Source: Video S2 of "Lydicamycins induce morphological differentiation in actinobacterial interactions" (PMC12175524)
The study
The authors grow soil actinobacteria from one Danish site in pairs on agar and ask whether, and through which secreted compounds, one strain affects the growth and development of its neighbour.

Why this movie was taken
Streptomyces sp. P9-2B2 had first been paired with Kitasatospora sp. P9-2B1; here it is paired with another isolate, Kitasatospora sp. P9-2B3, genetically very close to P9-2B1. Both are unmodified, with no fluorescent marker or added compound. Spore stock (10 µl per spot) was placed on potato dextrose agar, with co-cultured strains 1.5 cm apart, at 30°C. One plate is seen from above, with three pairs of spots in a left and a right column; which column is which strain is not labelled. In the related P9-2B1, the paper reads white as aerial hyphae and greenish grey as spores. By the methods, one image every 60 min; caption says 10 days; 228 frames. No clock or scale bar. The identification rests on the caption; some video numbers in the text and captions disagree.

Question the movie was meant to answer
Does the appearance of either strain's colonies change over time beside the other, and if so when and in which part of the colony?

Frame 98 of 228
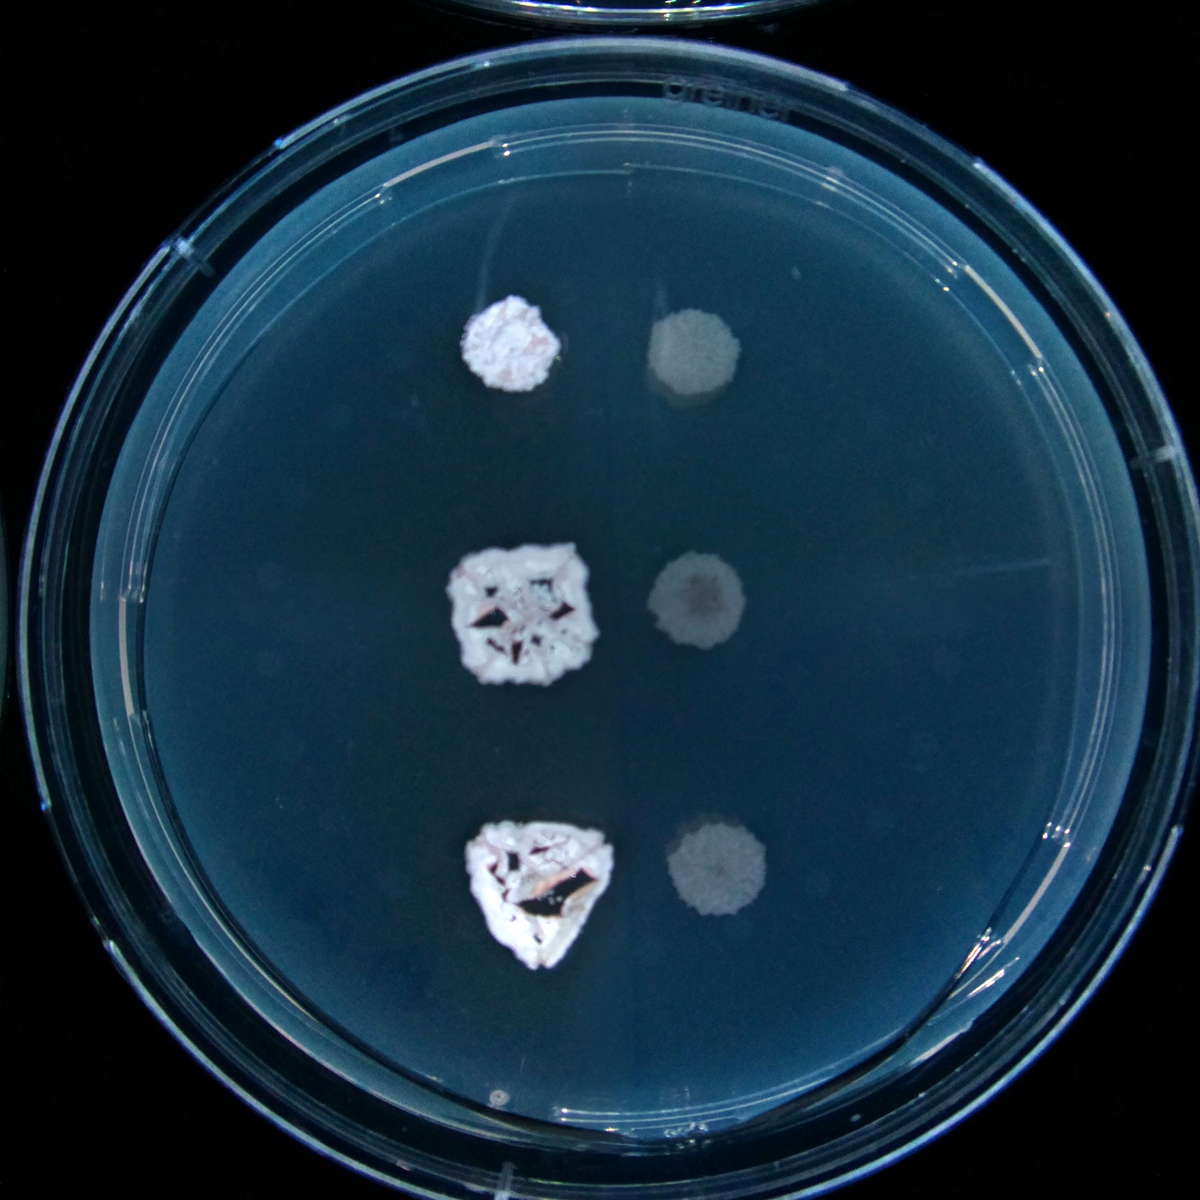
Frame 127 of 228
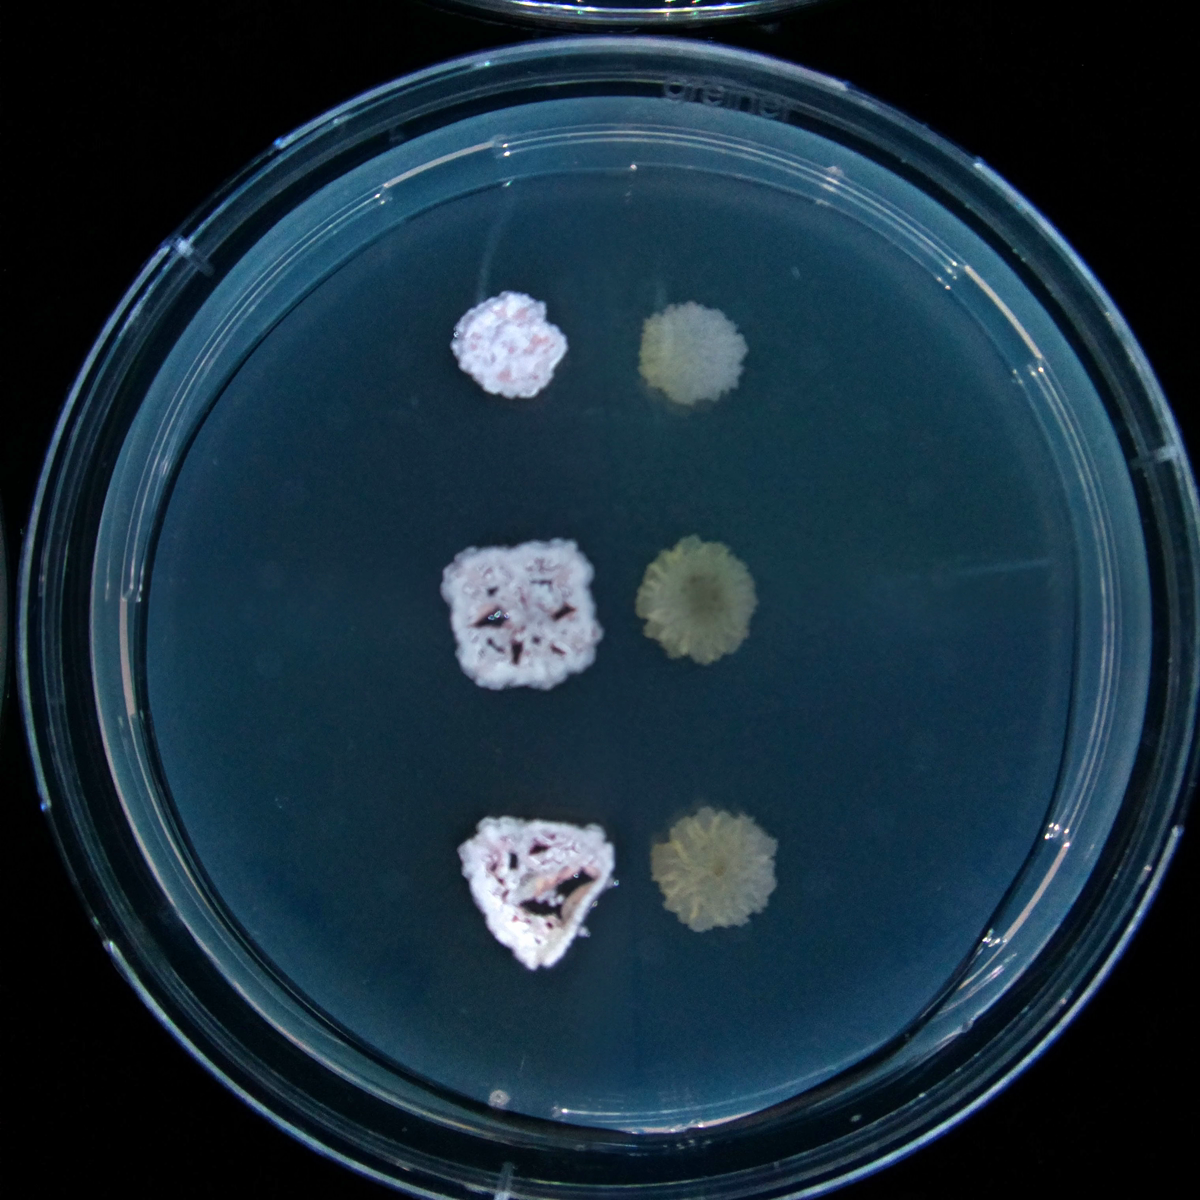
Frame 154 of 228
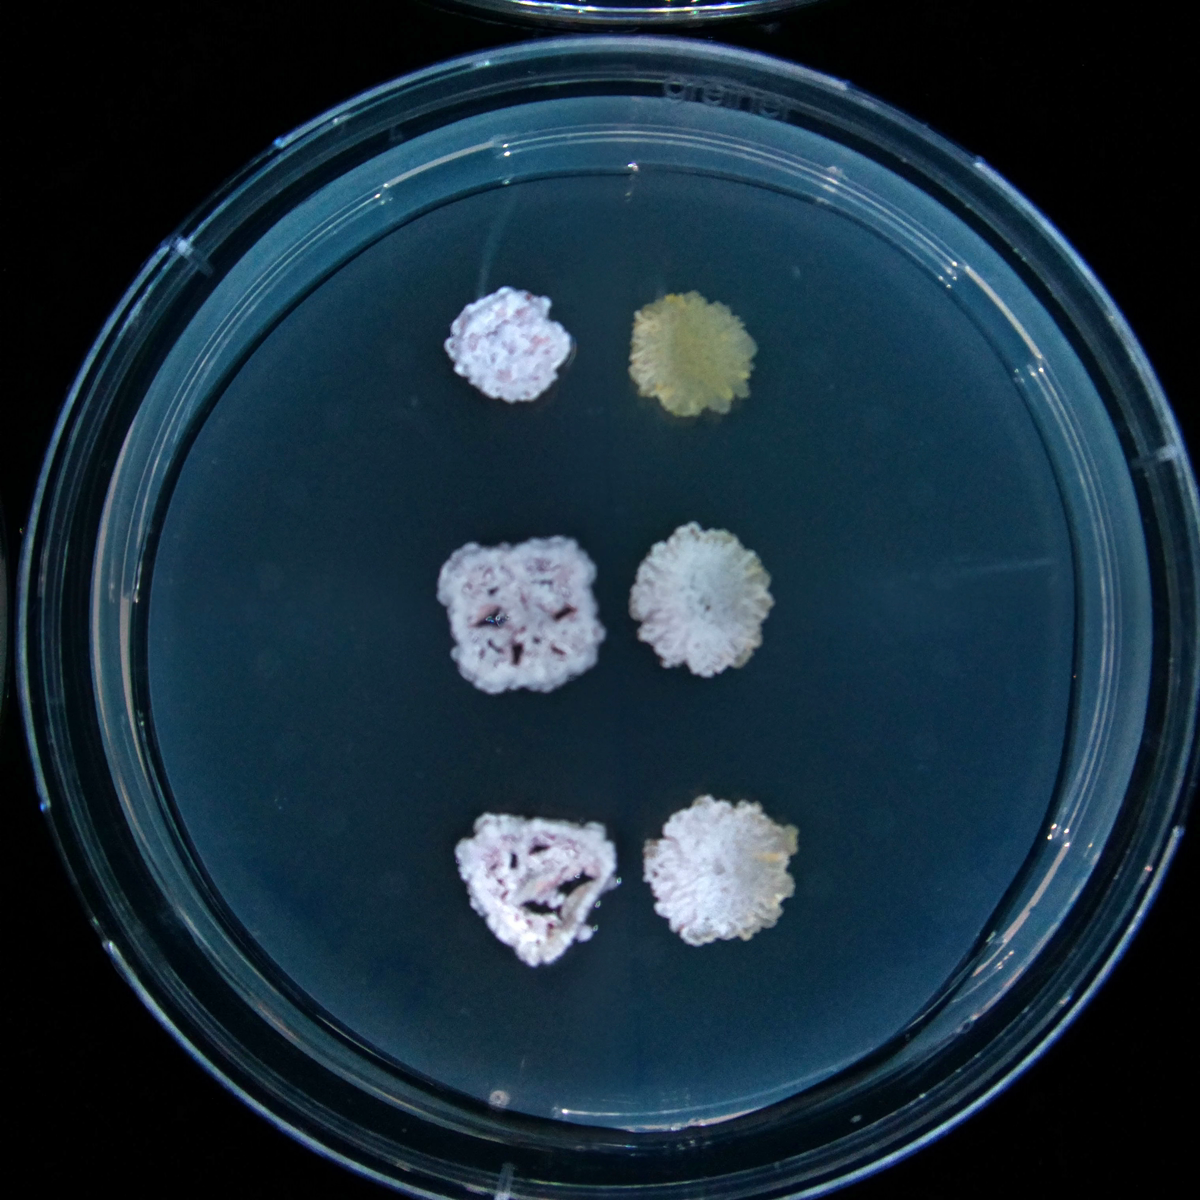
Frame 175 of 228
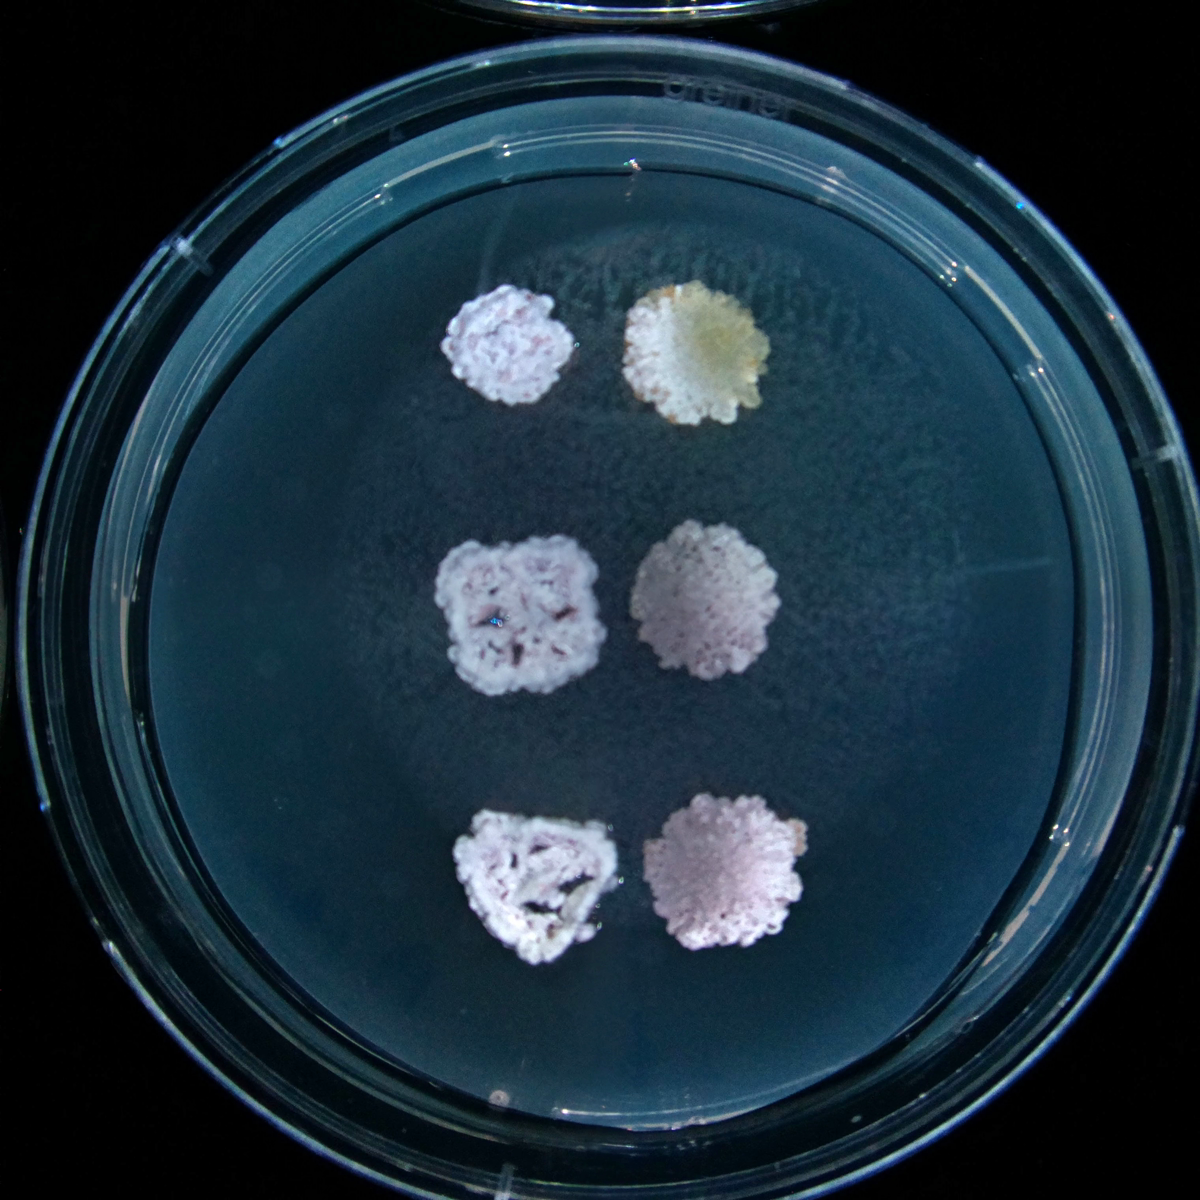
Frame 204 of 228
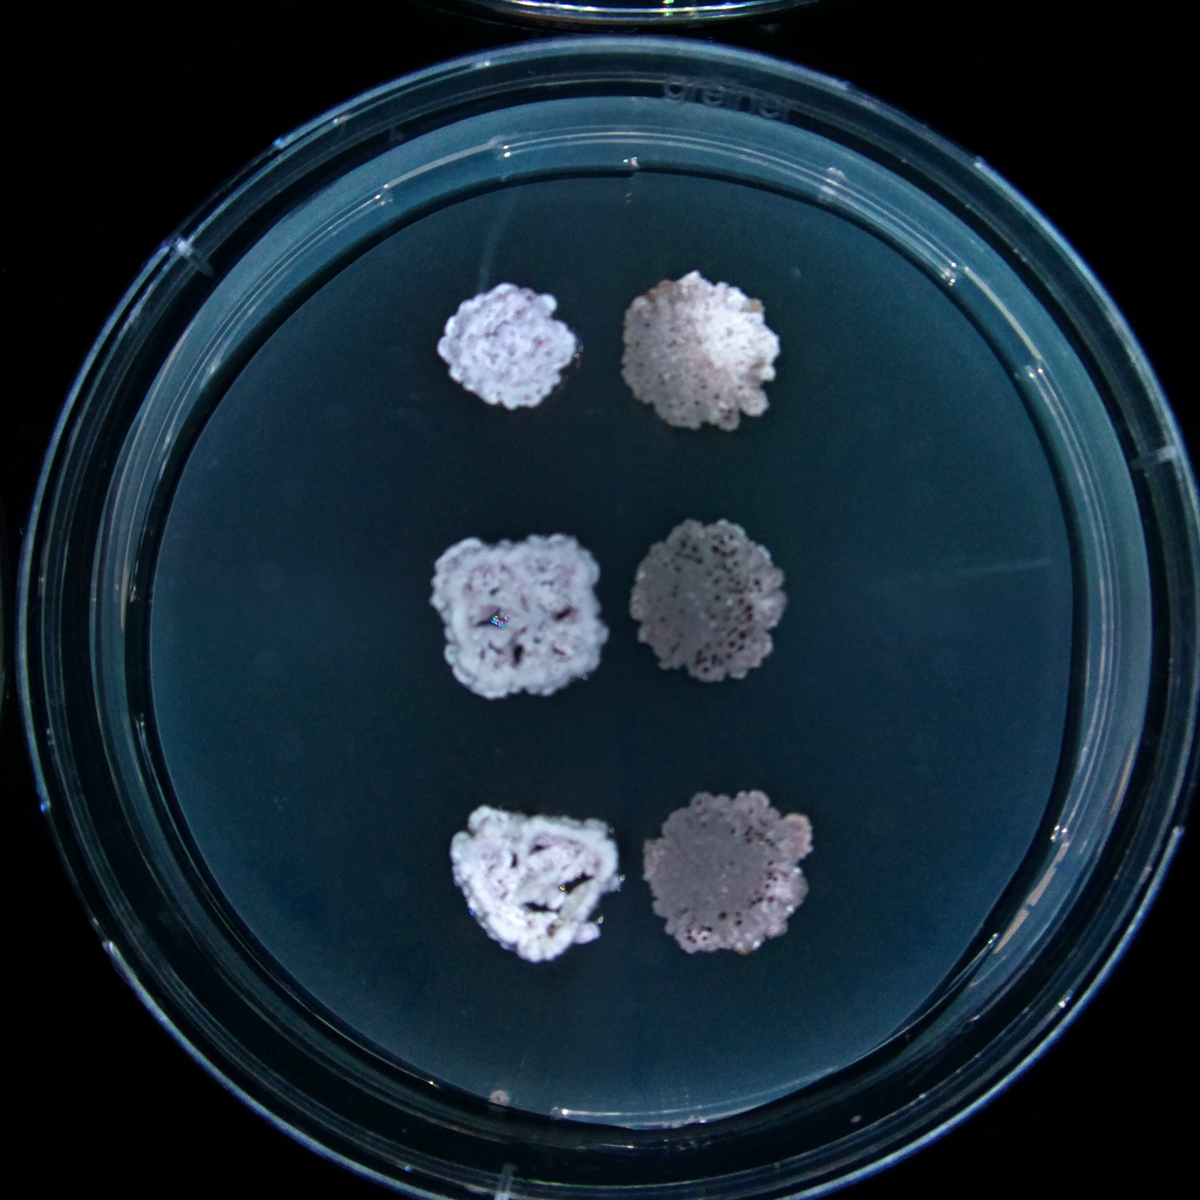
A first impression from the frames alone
Three developmental states (yellow, white, grey) cross each colony as successive fronts from the partner's side, without contact. Seen: in each right-column colony, yellow, then white, then grey starts on the side nearest the left colony and moves across. The order is kept in all three pairs although the timing differs, and a gap of agar remains at the end. Known: age-driven development usually starts in the older centre, and hyphae extend too slowly to carry a front across a colony in about 20 h. Inference: the partner sets a gradient that switches existing mycelium. Three separable fronts raise the question of whether one cue at rising thresholds drives all steps, or whether one early trigger starts an internal clock. In the top colony the white front also crosses more slowly, which is hard to explain by a purely internal clock started once by the yellow front.

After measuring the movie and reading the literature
Neighbour-side yellow, white, grey waves cross each colony
Beside one soil bacterium, all three Kitasatospora colonies in this movie turned yellow, then white, then grey in waves that began on the neighbour's side and moved faster than the colony grew; the paper already reports these waves, though not, in the parts read, their speeds or the similar white-to-grey delay of about 20-28 hours.

When Kitasatospora P9-2B3 grows beside Streptomyces P9-2B2, 3 of 3 colonies yellow, whiten and then grey, each change beginning on the side facing the neighbour. The first reader saw this correctly. Space-time plots show three slanted bands, and per-pixel timing maps fit fronts moving away from the partner within 0-28 degrees. Fronts travel about 3-5 px per h while the colony edge advances 0.3-0.5 px per h, so existing mycelium must be changing state.

The decisive missing tests come first: no solo P9-2B3 movie, no mutant partner with P9-2B3, and no partner removal between fronts. What the other movies offer is indirect. In S1 the related P9-2B1 lies on the opposite side of the partner, and all fronts reverse in 3 of 3 colonies, which rules out lighting or tilt. One M1146 colony whitens from the partner's side and one M145 colony partly; the measured P9-2B4 colony shows no sweep. Beside a lydicamycin-deficient partner, the one P9-2B1 colony yellows without a partner-side sweep, and no white or grey front crosses it, although small white and grey rim patches appear late.

That last movie narrows the interpretation. Yellow does not need lydicamycin from the partner: it appears there and in solo P9-2B1. The wild-type partner biases its timing, while the colony-wide white and grey waves depend on it, through lydicamycin by the paper's evidence.

Threshold cue or clock cannot be decided. White-to-grey takes 21-28 h in 6 of 6 colonies, or 20-24 h by an end-point-free measure, which suggests local maturation after whitening. But it tends to shorten in later colonies, partly because the movie ends, and within S1 it varies more than the yellow-to-white delay. Yellow-to-white is 29-30 h in two S2 colonies, 41 h in the top one and 46-49 h in S1. The slower top white front is real but is one colony, next to the smallest partner. I put the local-interval reading as a new result at 20%.

The main finding is already published. The source describes three phases starting nearest P9-2B2, calls them wave-like, attributes them to a diffusible metabolite and says P9-2B3 does the same. Fig. S10 could not be opened. Ordered waves of developmental gene expression, distorted by a neighbour, are known in S. coelicolor (PMC8262882). Only the kinetics remain unreported in the passages I read.

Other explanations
1. One cue with three rising thresholds (about 30%). For: over six colonies, yellow-to-white delay is longer where the white front is slower (rank correlation 0.99 at the 50% level, 0.61 at 30%, 0.94 at 70%). Against: most of that variation lies between plates and strains. Within S1 the delays are 49, 49, 46 h (CV 0.03); within S2 it rests on one colony, the top one (41 against 30 and 29 h). Yellow also appears with the mutant partner. Not settled.

2. One trigger at yellowing, then a fixed clock for all steps (about 15%). For: within S1 both delays are similar across colonies. Against: 41 against 29-30 h in S2; in S6 yellow is not followed by colony-wide white or grey (1 colony).

3. Nutrient or iron depletion by the partner as the main cause (about 10%). For: starvation drives development generally. Against: the mutant partner grows beside the receiver without fronts, though it also develops slowly; pure compound induces at 100 µg (paper).

4. Lighting, tilt or colour processing (under 2%). Against: direction reverses in S1; in the S3 colony measured, x 670-726 whitens at frames 39-47 with no sweep, while a similar line measurement finds a sweep in M1146 (frames 81 to 123).

5. Ordinary age-driven development (under 3%). Against: fronts start at one edge in 6 of 6 colonies, not in the older centre.

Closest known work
Nearest: PMC12175524 (opened, the source): same three phases, direction and proposed cause. Left as new: only front speeds and delays.
PMC8262882 (opened): in Streptomyces coelicolor, redZ, adpA and bldN reporters advance as ordered separate waves, and a neighbour (Amycolatopsis AA4) makes bldN asymmetric. Same: ordered developmental waves and neighbour-set gradients. Differs: waves go outward from the centre, and that neighbour suppresses aerial growth on its side by depleting iron.
PMC13061897 (opened in passages): desferrioxamine B from a neighbouring Streptomyces stimulates aerial growth and directional expansion. Same: diffusible cue. Differs: siderophore, no three-state front in the passages read.
PMC12919038 (listing only, not opened): sporulation wave in Bacillus subtilis biofilms.

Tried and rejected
A fixed yellow-to-white spacing (delay times white speed about 139 px, CV 0.07) was dropped as a finding: within plates it rests on one colony. Half-change levels of 30, 50, 70% gave the same order and direction, but the contrast between delays nearly vanishes at 70% (white-to-grey CV 0.13, yellow-to-white 0.15), and within S1 the white-to-grey delay varies more (CV 0.10) than yellow-to-white (0.03). Restricting the window to 22 or 30 h after peak gave CV 0.05-0.06, but a short window itself limits the spread, so it is not used as evidence. White-to-grey delay changes by -4.0 to +7.3 h per 100 px across colonies, with no common sign. The first map of the middle colony had only 45 pixels, redone with 217. The first line analysis stopped with an error after S2; first S3-S6 plots used wrong rows, redone in a check. Absolute yellowing times in S6 against S1/S2 were not compared: different imaging and uncertain frame interval. Six searches gave no closer match.

